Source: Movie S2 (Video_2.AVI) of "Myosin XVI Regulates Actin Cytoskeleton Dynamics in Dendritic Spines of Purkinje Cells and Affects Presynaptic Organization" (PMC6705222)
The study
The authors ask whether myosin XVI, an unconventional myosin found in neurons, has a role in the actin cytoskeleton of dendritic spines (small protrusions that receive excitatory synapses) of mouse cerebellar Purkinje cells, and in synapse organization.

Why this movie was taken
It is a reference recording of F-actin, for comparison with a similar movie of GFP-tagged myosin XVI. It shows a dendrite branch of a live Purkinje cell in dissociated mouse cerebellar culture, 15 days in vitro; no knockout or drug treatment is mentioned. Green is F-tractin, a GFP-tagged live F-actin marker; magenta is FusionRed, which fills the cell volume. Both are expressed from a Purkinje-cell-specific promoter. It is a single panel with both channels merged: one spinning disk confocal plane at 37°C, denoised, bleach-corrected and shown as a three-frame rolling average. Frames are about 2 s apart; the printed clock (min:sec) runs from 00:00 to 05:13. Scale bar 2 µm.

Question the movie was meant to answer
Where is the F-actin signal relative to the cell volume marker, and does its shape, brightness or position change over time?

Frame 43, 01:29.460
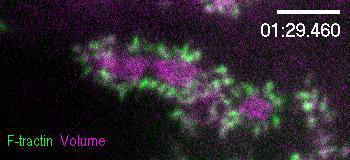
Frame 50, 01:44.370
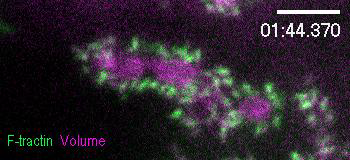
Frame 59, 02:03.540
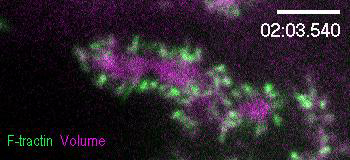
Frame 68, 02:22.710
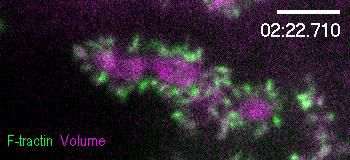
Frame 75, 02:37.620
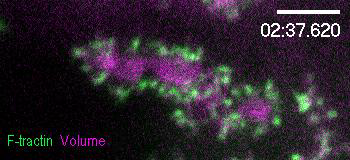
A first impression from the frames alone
A neighbouring pair repeatedly trades F-tractin in a see-saw. Seen: the outer head is bright while its base patch fades near 02:03. The head then dims while the base spreads by about 02:37. Near 03:37 the base is compact and the head diffuse, and from 03:44 this reverses. The outer streak is bright near 04:26, the neighbour is clearer by 04:41 and brightest at its base near 05:00, and the outer head is bright again at 05:13. This is several exchanges in one pair, which is more specific than the general divergence described in the notes. Inference: the two sites may share a neck or compete for a limited local pool of actin monomer, Arp2/3 or cofilin activity. A rigid pair rocking through the single focal plane could produce the same alternation.

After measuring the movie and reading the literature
Two neighbouring actin spots brighten in turn
In one living nerve-cell branch, one pair of neighbouring actin-rich spots seems to brighten in turn for about two cycles, but over the whole stretch this is no stronger than chance pairing of independently flickering spots can give, and there is no sign that actin passes between them.

The tests that would settle the cause, z-stacks and photoactivation of actin in one head, cannot be run on this file. What follows is one pair in one movie.

Purkinje-cell spines are packed with actin filaments whose brightness and shape keep changing. The first reader picked one neighbouring pair on the outer side of a rounded dendrite segment and saw the two brighten in turn, as if sharing a limited supply of actin.

The pair is real and the described order is mostly right. The head peaks at frames 50-64, the patch at its base at 78-104, the head again at 114-128, the patch at 137-143, and the head recovers at the end. Drift, splicing, saturation and the three-frame average do not explain it. But in frames 34-90 the two are unrelated (r=-0.02); only in 91-148 are they strongly opposed (r=-0.82). Over the whole window r is -0.46, which 11-16 % of surrogates reach.

The decisive comparison is with other pairs. Two of 16 similarly spaced pairs are at least this opposed, as are 7-9 % of distant pairs; among 16 pairs an eye will probably find one. In five other movies 4 of 66 neighbouring pairs reach this level, about 4 expected from distant pairs, though the only other F-tractin movie gave just 5 pairs. A see-saw added to six ordinary pairs was recovered clearly in four.

Nor is the total clearly conserved: integrated over each structure, the correlation shrinks to -0.23 or -0.07. The head stretches into a streak and a second streak grows from the base patch. The volume marker does not alternate, which argues against simple rocking, yet it follows the head (r=0.60), so volume or focus contributes.

Against my reading: only 0.15 % of distant pairs match the second-half opposition, and one other neighbouring pair reaches -0.87 in the first half. A small chance of local redistribution remains, though signal shifting between adjacent regions would look the same.

The source paper notes shape dynamics in this movie (Fig. 2E is a single frame) and measures single-spine fluctuations without comparing neighbours. Opposed actin changes at two places in one hippocampal spine are published, with independence between spines. I conclude that this pair most likely shows ordinary independent flicker. The movie's scale bar disagrees about 2.4-fold with Figure 2E.

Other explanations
1) Rocking or focus change of a rigid pair through the plane (about 12 % as sole cause): for, head F-tractin tracks head FusionRed (0.60); against, FusionRed of head and base goes together (+0.26 to +0.33), not in antiphase. Needs z-stacks; shaft light could mask antiphase in the dim FusionRed.
2) True exchange or competition for a shared actin or Arp2/3 pool (about 7 %): for, second-half r -0.82, FusionRed not in antiphase, two strongly opposed neighbour half-windows; against, no first-half relation, integrated r -0.23 to -0.07, ratio correlation -0.14, 4 of 66 elsewhere. Needs photoactivation; G-actin is not imaged.
3) Redistribution within one forked spine with two F-actin foci (about 5 %): the V shape at frames 107-148 fits a fork; a shared neck is not resolved.
4) Processing artefact (about 1 %): histogram-matching bleach correction acts on the whole image and should not set two spots in opposition; drift 0.3 px.

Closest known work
PMC4736993 (passages opened): nearest. Hippocampal GFP-actin line-scan FRAP; distal and proximal zones of a spine change recovery slope in opposite directions in 13 of 25 spines, read as an actin monomer flux within the spine; it also concludes that each spine is regulated independently of its neighbours. Same: opposed actin change at two sites; independence between spines. Differs: within one spine, recovery slope after bleaching, ms sampling, hippocampus.
PMC7889935 (passages opened): spontaneous asymmetric spine fluctuations from polymerisation foci that arise and vanish; no pair test.
PMC11365941 (passages opened): neighbouring spines compete for resources in stimulated plasticity over minutes to tens of minutes; not spontaneous F-actin.
PMC6705222 (source, passages opened): single-spine fluctuation SD in the same cell type.
PMC2771285 (abstract only): F-actin motion inside spines.
Left as new: only an unexplained two-minute antiphase stretch in one Purkinje pair.

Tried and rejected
Fixed boxes, tracked spots and whole-structure integration; time lags (no better short lag: -0.46 at 0 and at -4 frames; +0.49 at -24); 8-frame changes (r=-0.28), ratio and FusionRed-corrected traces; splice, drift, saturation and averaging checks; phase and circular-shift surrogates; near and far pair nulls in six movies; injected see-saw control, clear in 4 of 6 pairs, weak in 1, failed in 1. The second-half r was not corrected for choosing the window. The first run on Movies S4-S6 crashed because they are grey-scale and was repeated. No further analysis was run after the first hand-in: one tool call was left.

